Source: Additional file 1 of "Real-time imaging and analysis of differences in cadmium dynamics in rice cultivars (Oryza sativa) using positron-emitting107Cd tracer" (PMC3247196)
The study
The authors feed radioactive 107Cd to intact rice plants (Oryza sativa) and follow it with PETIS, a positron-emitting tracer imaging system, comparing cultivars known to differ in grain Cd.

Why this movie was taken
It is the root experiment at the vegetative stage. Six seedlings, 2-3 weeks old, stand side by side in separate compartments of a flat acrylic root box, with the detectors focused on the roots. Three are japonica, low grain Cd (Nipponbare, Koshihikari, Sasanishiki); three are indica, high grain Cd (Choko-koku, Jarjan, Anjana Dhan). They are probably in this order from left to right, but the frames carry no names. 107Cd plus 0.1 µM nonradioactive Cd was given once, at the start, in 0.5 mM CaCl2 solution, so the solution is radioactive too. Colour shows tracer signal; no colour key is given. The printed clock runs from 0.2 to 24.0 h, about 10 min per frame (the paper describes 36 h of imaging). Field typically about 12 x 19 cm, resolution about 2 mm; no scale bar.

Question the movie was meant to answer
How does the Cd signal in the solution and roots change over time, and does it differ between the cultivars?

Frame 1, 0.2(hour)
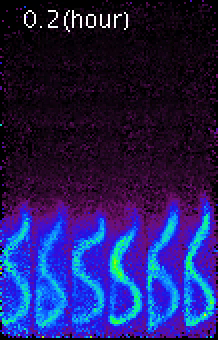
Six intact rice seedlings are beginning to take cadmium from a shared kind of solution, each root system in its own compartment. Roots first bind Cd²⁺ to negatively charged cell walls, and epidermal and cortical cells import it through metal transporters, chiefly OsNramp5 in other studies. Root cells can then lock Cd in vacuoles through OsHMA3 or pass it inward to the xylem, where OsHMA2 helps load it for transport to the shoot. Other work links weak OsHMA3 function to high shoot and grain Cd in the three indica cultivars named here. The movie tests whether such differences already show in how roots draw down and hold Cd; the tracer reports total 107Cd, not its compartment.

About ten minutes in, every root bundle already stands out as a winding band against the still radioactive solution, so roots have concentrated Cd above the bath. At this speed, wall binding probably contributes much of the signal, alongside early uptake. The fourth plant, probably Choko-koku, has the strongest stretches, but root mass and packing could explain that. Above the roots there is only faint, diffuse signal with no shoot outline, so Cd delivery to the shoot is not yet detectable.

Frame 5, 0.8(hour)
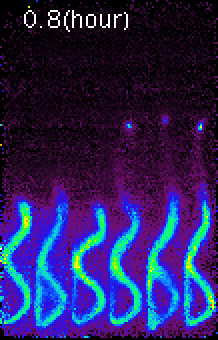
The roots are stripping Cd from their bath, and the three probable indica plants are already sending some of it upward. Solution signal falls as the root bundles gain, fastest up to about 0.3 h. The indica roots then nearly level off while the first three plants' roots keep climbing, so the fourth plant's early lead has gone. Solution is most depleted around the indica roots and least around the first two plants, though root mass or mixing could contribute.

A compact spot now sits well above each indica root bundle, joined to it by a faint trail. The spots emerge at about 0.5 h in the fourth and sixth plants, slightly later in the fifth, then strengthen; the japonica plants show none. They probably mark the shoot bases, where nodes collect metals arriving in xylem sap. Such early arrival fits weak OsHMA3 vacuolar trapping leaving more Cd for xylem loading, but transpiration could also differ.

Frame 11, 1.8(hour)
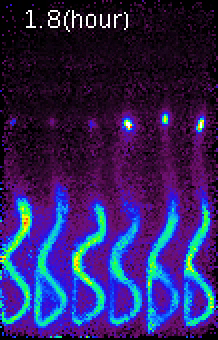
Cadmium is now reaching the shoot base in all six plants, but far more of it in the probable indica plants. Their shoot-base spots keep strengthening; the fourth plant's becomes the strongest by about 1.2 h, and the fourth and sixth cores then reach the top of the display scale. Faint spots emerge at the same level in the first three plants at about 1.3-1.5 h. Japonica roots therefore slow or reduce xylem delivery rather than block it. Some of the apparent delay may simply be a weaker flow taking longer to become detectable.

All three indica root systems lose signal while their bases gain, the fourth by more than a tenth and the fifth and sixth by about half that, so export now exceeds uptake from their depleted baths. Anjana Dhan roots likewise peak within an hour and then decline in other 107Cd imaging (PMC4047016). The japonica roots still gain, because the first two plants' baths are still being drained and, probably, OsHMA3 holds the newly absorbed Cd in vacuoles. The connecting trails stay faint, suggesting that Cd passes through and collects at the base. No leaf signal is clear above it yet.

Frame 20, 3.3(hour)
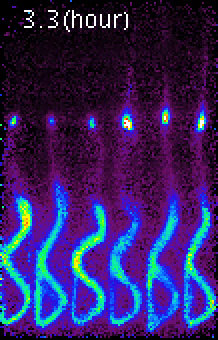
Cadmium is now moving past the shoot base in the probable indica plants. A faint streak rises above each of their bases, first hinted at around 2.2-2.5 h and clearer by 2.8-3.3 h, probably tracing leaf sheaths or the young leaves inside them. The base still holds far more tracer than anything above it, so its nodes and growing tissues apparently retain most arriving Cd and pass on a little. In other work OsHMA2 is strongly expressed in the rice shoot base and lies at the phloem of nodes (PMC5920337), where it could divert Cd toward young leaves; these frames cannot tell that route from direct xylem flow.

The japonica bases keep gaining, clearly in the first and third plants and less in the second, but no streak rises above them. The first and third plants' roots have levelled off, while the second's still creep upward as its bath, the slowest to empty, keeps losing tracer. All three indica root systems continue to fade, the sixth least, so export still outpaces resupply there, consistent with weaker vacuolar trapping.

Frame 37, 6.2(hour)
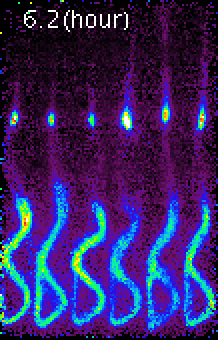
The shoot bases of the fifth and sixth plants are shifting from filling to passing cadmium on. They stop gaining or dip slightly, while the tracer in the streaks above all three indica bases more than doubles; the fifth plant's streak reaches the top of the field by about 4.2 h. Outflow into leaf tissue, probably along sheaths and young leaves, now seems roughly to match arrival from the roots. The fifth plant's streak is at first stronger near the top of the field than halfway up, as if Cd in fast sap passes the middle stretch and collects higher up. The fourth plant's base stays at the top of the display scale, so further gain there could be hidden.

The japonica plants follow later. Their bases keep filling, the third levelling off by about 5 h, the first slowing from about 5.5 h and the second still climbing steeply at 6.2 h; faint, short streaks emerge above them at about 4.5-6 h. The first plant's base now rivals the sixth's in peak signal, so shoot-base signal alone separates the groups less well than leaf delivery.

The indica roots' earlier loss has slowed or stopped, so the tracer left there is probably wall-bound or vacuolar and slow to move. The second plant's roots finish draining their bath only about now.

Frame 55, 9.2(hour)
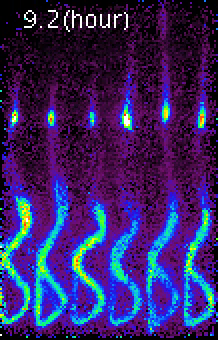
The roots and most shoot bases have settled, but cadmium is still flowing on into the shoots. The second plant's base has not levelled off: it gains about a third more tracer over these 3 h, the slowest-filling of the six. The fifth plant's base slips slightly below its earlier peak while the others hold. Above these steady bases, all three indica streaks gain roughly a third to two-fifths more tracer, probably in leaf sheaths and young leaves, and the first and second plants' short streaks at least double. A base that holds constant while the tissue above it gains is a through-route, with arrival roughly matching departure, rather than a closed store. Japonica shoots pass on Cd too, but less and later.

The roots barely change: the first and third plants' remain strongest and the fourth and fifth plants' weak. With a half-life of about 6.5 h, uncorrected 107Cd would lost over a quarter of its signal in 3 h, so these images are probably decay-corrected and the steady roots are real. Their baths are depleted, so Cd still reaching the shoot probably leaks slowly from the large root pool held in vacuoles or on walls.

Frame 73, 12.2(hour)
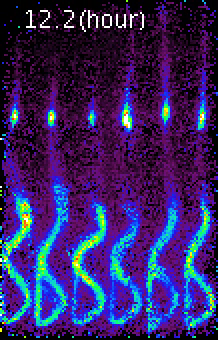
Cadmium keeps moving slowly upward although the root bundles look unchanged. The fifth plant gives the clearest evidence: the middle stretch of its leaf streak gains well over half as much tracer again in these 3 h, while its base stays level or slips slightly. Tissue above the fourth and sixth bases also gains a little. The second plant's base is still filling, by nearly a tenth, and the trails joining the first and second plants' roots to their bases strengthen.

Roots can supply this without visibly fading, because the amount gained above them is only a few percent of what they hold. That fits a slow leak to the xylem from Cd that is mostly immobilised on walls or in vacuoles, where other work places it as phytochelatin-thiol complexes. The first and third plants' roots still hold the most tracer, while the probable indica plants keep the stronger leaf signal.

The growing speckle without overall dimming supports decay correction, since fewer real counts are being scaled up; isolated hot pixels in the first plant's roots are therefore not new uptake.

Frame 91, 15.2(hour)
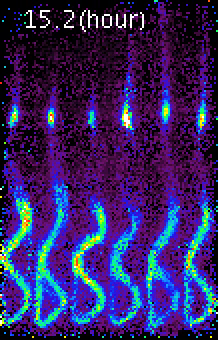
The roots keep their cadmium, but the fifth plant's shoot goes on gaining it. The middle stretch of its leaf streak again brightens steadily, now by about a third, while its base does not rise, so Cd is passing through the base into leaf tissue. The fourth plant's streak may gain a little too. The second plant's base still fills slowly, by about a twentieth; the other bases vary within the flicker between frames, and the fourth plant's upper roots do not fade.

The distribution also shows how each plant divided its dose. The third plant holds strong root signal and the weakest base, as expected if vacuolar trapping limits xylem loading; the fourth shows nearly the reverse. The sixth plant's roots, however, hold at least as much signal as the second's, so root retention alone does not separate the cultivar groups cleanly. Root mass probably contributes.

Bases show no sustained emptying into leaves, so the leaf gain must largely be replaced from the roots. Whether it leaves the base in xylem, or is first transferred to phloem in the nodes, cannot be told from total tracer.

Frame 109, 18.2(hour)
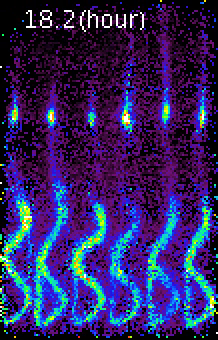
Cadmium continues to collect in the fifth plant's leaf tissue: the middle stretch of its streak gains about another two-fifths over these 3 h, while its base stays level. The fourth and sixth plants' streaks change less clearly, and the second plant's base is now nearly level. Root bundles hold steady, so most Cd left in them behaves as a slowly exchanging pool, probably in vacuoles or bound to walls, with only a small fraction still draining into xylem. The fourth plant's thinly labelled upper roots do not visibly fade further, even though its base remains the strongest.

Trails still join roots and bases, strongest in the first and second plants. They could carry a slow residual xylem flow or hold Cd in the tissue along the path; total tracer cannot separate these.

By 18.2 h only about one-seventh of the original 107Cd remains undecayed, so small late transfers can no longer be read from single frames and show only when many are considered together.

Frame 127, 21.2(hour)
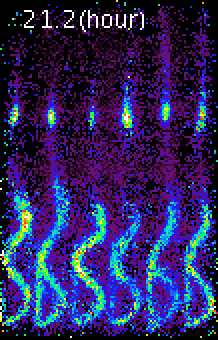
The roots and bath hold steady, while the flow of cadmium into the leaves has become slow and hard to measure. The fifth plant's leaf streak may gain slightly more tracer as its base weakens a little, so the base itself may now be giving up some Cd to the leaves. No other root bundle or base clearly changes: the sixth plant's base looks more ragged, but it varies as much between neighbouring frames, with only about a tenth of the 107Cd left undecayed.

If the intact shoots are still transpiring, as is likely, water should keep moving up the xylem. The slow transfer would then reflect a small pool of mobile Cd in the root symplast available for xylem loading, rather than a lack of flow. The roots also show no clear net release back into the bath, since the solution between them does not steadily regain signal. Together these fit Cd held in vacuoles or firmly bound to walls and leaking out slowly, although balanced uptake and efflux would look the same in the roots.

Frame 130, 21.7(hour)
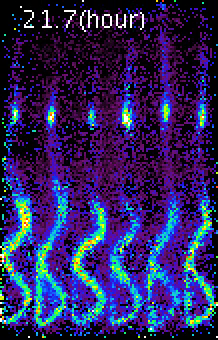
The plants did not visibly redistribute cadmium over this half hour. The first plant's base looks weaker at 21.7 h, but the drop appears only in the latest frame and its roots show no matching gain, so counting noise is the likelier cause. The sixth plant's base is compact again, confirming that its earlier raggedness was noise rather than Cd moving within the node.

The strongest stretches of the first and third plants' roots also stay in place, with no band of tracer advancing toward the shoot. That fits Cd held locally in vacuoles or on cell walls, released to the xylem too slowly to thin those stretches. Denser root packing could still explain why they are strongest. The slow gain in leaf tissue over earlier hours needs only a few percent of the root Cd, so half an hour without visible change does not mean that it has stopped.

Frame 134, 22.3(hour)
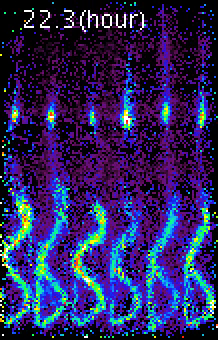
The plants still show no net movement of cadmium. The first plant's base is strong again, supporting the earlier reading that its dip was counting noise rather than Cd leaving the node. The fourth plant's base and the tissue just above it vary between frames without a sustained gain, so they give no evidence of a new pulse into the leaves.

The plateau also preserves a difference within the probable indica group. The fourth plant keeps the strongest base, with tracer in the tissue immediately above it, whereas the fifth has a weaker base but a streak still reaching the top of the field. Their nodes may divide arriving Cd differently between local retention and passage into leaf sheaths or young leaves. Plant size, leaf stage and position could produce the same contrast, and one plant per cultivar cannot separate these explanations.

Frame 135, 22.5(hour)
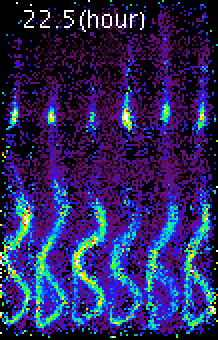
The plants show no net cadmium movement over these ten minutes or so. A few bright points at the bend of the fourth plant's roots are gone, but its neighbouring root segments and shoot base show no matching gain, so this is counting noise rather than a packet of Cd entering the xylem. The second and third plants' bases look slightly weaker, again within the flicker between frames.

Every root bundle still carries tracer along most of its visible length, rather than only near tips or close to the shoot. Cd therefore appears to be retained where it was taken up or bound along the roots, probably in the vacuoles and walls of many cells, instead of draining toward the base. Overlapping roots and the roughly 2 mm resolution prevent assigning it to particular root zones or to cortex versus stele.

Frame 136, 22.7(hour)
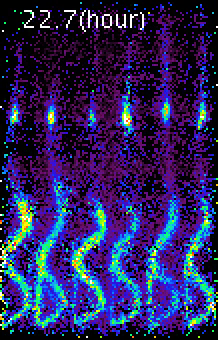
The plants show no net cadmium movement over these ten minutes or so. The fifth plant's base looks stronger at its core and the third's slightly stronger, but neither base gains tracer as a whole. The third plant's rise also reverses the slight dip noted at 22.5 h, so both changes fit counting noise better than a fresh xylem delivery. The early loading of the bases, by contrast, built up steadily across many frames.

The fourth plant's base remains the strongest, so its contrast with the fifth still stands, though the fifth's changing core shows that a single frame cannot measure its size. The fifth plant's leaf streak is faint at any one point but long, and by now it holds almost as much tracer in total as its base. Cd in that plant is therefore spread over three sites, root, base and leaf tissue, whereas in the third plant nearly all of it is still in the roots.

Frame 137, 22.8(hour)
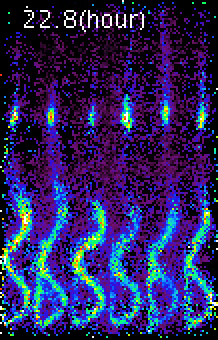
The plants show no net cadmium movement over these ten minutes or so. The first plant's base looks narrower and the second's peak slightly lower, but neither base's surroundings nor roots gain to match, so counting noise explains both.

The second plant's roots and base remain joined by a continuous faint trail in both frames, whereas the third plant, also probably japonica, shows no clear trail and has the weakest base despite strongly labelled roots, consistent with strong root retention. The trail does not measure delivery, however: the fourth plant has the strongest base but a fainter trail than the second. Its early, rapid flow may have passed through that stretch, while Cd moving slowly in the second plant had longer to be taken up or bound along the way. Because the second plant's base is no longer filling measurably, its trail need not mean ongoing xylem delivery: Cd may simply be held in walls or vacuoles, or entry and exit at the base may balance.

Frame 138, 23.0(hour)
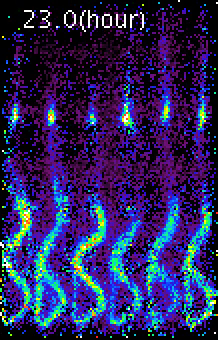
The plants show no net cadmium movement over these ten minutes or so. The fourth plant's uppermost roots look thinner and a few points appear in the tissue above its base, but the base itself does not change to match. The sixth plant's upper roots lose their brightest points without any gain at its base. With so few decays left to count, both changes fit noise better than Cd leaving the roots.

The fourth plant's upper roots are still informative, because Cd exported from the roots below must pass through their stele to reach the shoot. They hold little tracer, while the base above them remains the strongest of the six. That base therefore probably keeps Cd delivered in the first hours, held in node tissue, rather than depending on a large present flow. Fast, dilute xylem sap could still carry some Cd through with almost no visible signal.

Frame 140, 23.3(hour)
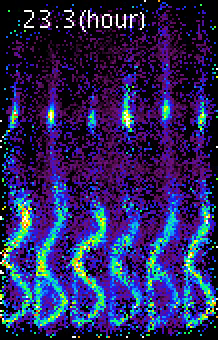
The plants show no net cadmium movement over these twenty minutes or so. The sixth plant's base strengthens and then weakens again, while the streak above the fourth plant's base looks more continuous without a matching loss from its base or roots, so neither shows a fresh transfer into the shoot.

The first and second plants' bases, probably japonica, are now at least as strong at their cores as the fifth and sixth plants' bases, probably indica. The amount held at the base therefore does not divide the two groups. The tissue just above the base still does: in the indica plants it carries about two to four times the signal of the japonica plants. Indica bases thus not only filled sooner, they passed on more. That fits weaker vacuolar trapping sending more Cd to the xylem, whereas base content also depends on onward export and how much the nodes bind. Differences in plant size and in the share of the shoot within view could change the size of this difference.

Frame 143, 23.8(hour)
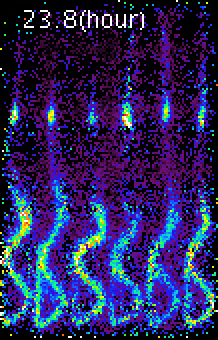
The plants show no net cadmium movement over this half hour. The second plant's base brightens and dims from frame to frame while its roots and trail stay much the same, so counting noise explains this better than repeated filling and emptying of its nodes.

The fourth plant's shoot does hold some Cd well above its base: sparse points line up along its axis in frame after frame, most extensively at 23.8 h. With about 8% of the 107Cd left undecayed, this cannot be called a fresh advance, and neither base nor roots lose tracer to match. All three probable indica shoots therefore carry Cd upward, probably in leaf sheaths or enclosed young leaves. The fifth plant still differs in degree: its upper shoot carries about twice the fourth's signal, with only about half the fourth's base. Its nodes may retain less of what arrives, or its leaf stage and position may differ. Xylem and phloem delivery remain indistinguishable.

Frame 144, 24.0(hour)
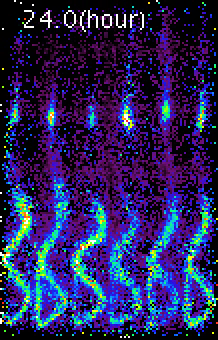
The plants end the movie with no net cadmium movement over these last ten minutes or so. The first plant's base weakens and the sixth's strengthens slightly, but their roots do not change to match, so counting noise explains both. The fourth and sixth plants' streaks are sparse, and only the fifth's is continuous to the top of the field.

Over 24 h, the probable cultivar difference lies in both timing and the final split of Cd between root and shoot. Indica roots drained their bath sooner and loaded bases and leaf tissue hours earlier. Root signal and base signal taken alone overlap between the groups, but the visible shoot tissue ends with roughly 0.3-0.6 of the root signal in the three indica plants and only 0.1-0.2 in the japonica plants. That fits OsHMA3 acting as a vacuolar gate on Cd entering the xylem, and the three indica cultivars carry a defective OsHMA3 (PMC8469809). This movie shows neither the transporter nor the compartment, and one plant per cultivar cannot exclude differences in root mass or transpiration.

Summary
Rice roots draw Cd from solution, hold part on walls and probably in vacuoles, and load the rest into xylem for the shoot. By 0.2 h all six root bundles exceeded their bath. Solution signal then fell, fastest up to about 0.3 h; the probable indica plants nearly emptied their baths within one to two hours, the first two plants only by about 4-6 h. Shoot bases gained tracer from about 0.5 h in the indica plants and from 1.3-1.5 h in the japonica plants. Indica leaf tissue showed streaks by 2.2-3.3 h, japonica tissue only at about 4.5-6 h and more weakly. All three indica root systems lost tracer as Cd moved upward, by roughly a fifth, a sixth and a tenth in the fourth, fifth and sixth plants by about 5 h, while japonica roots gained or kept theirs.

From about 9 to 24 h the root bundles and most bases barely changed, but transport did not stop. Leaf tissue kept gaining, most clearly along the fifth plant's streak up to about 21 h, and the second plant's base filled until about 18 h. These gains amount to only a few percent of the root signal, so they fit a slow leak from a mostly immobilised root pool. Increasing speckle reflects 107Cd decay and hides such transfers in single frames.

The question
The movie answers this largely, for these six plants. Over time, roots depleted the solution within about one to six hours, depending on the plant, and root Cd then settled near a steady level. Between cultivars, the probable indica plants drained their baths faster, their roots levelled off sooner, and all three then lost root tracer (0.8-5 h). The first and third plants, probably japonica, ended with the strongest roots, but the second and sixth plants' roots overlap, so final root signal alone does not separate the groups. The shoot-to-root split does: visible shoot signal ends at roughly 0.3-0.6 of root signal in the three indica plants and 0.1-0.2 in the japonica plants. The same study's shoot movie also shows much more leaf tracer in three of its six plants, in the same positions. One plant per cultivar, assumed plant order, unequal root mass, saturation of the fourth base and no colour key prevent a firm cultivar conclusion or uptake rates.

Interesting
1. Shoot bases behave as through-stations rather than closed stores. They filled within hours and then held steady or declined slightly while the leaf tissue above kept gaining, and the fifth plant's long streak ended with almost as much tracer as its base. I am confident of the pattern; that basal nodes do the sorting, perhaps through OsHMA2, which is strongly expressed in the shoot base (PMC5920337), is a guess. Moving labelled plants to tracer-free solution, in wild type and *oshma2* mutants, and sectioning the bases would test it.

2. Export slowed sharply but did not end although all roots, including indica roots, still held most of their Cd. Even with weak OsHMA3 trapping, some Cd may enter a slow wall or vacuolar pool that leaks to the xylem. I am confident that leaf gain continued, not of its source. Desorption washes, cell fractionation and a second tracer dose would separate wall binding from exhausted mobile supply.

3. The third plant combined strong roots with the weakest base, which stopped filling by about 5 h, while the second plant, also probably japonica, filled its base for about 18 h and built up a visible root-to-base trail. Xylem loading may vary within japonica, or the second plant's slower bath depletion may have prolonged its supply; confidence is low. Replicate plants, root weights, transpiration and xylem-sap Cd measurements would test this.

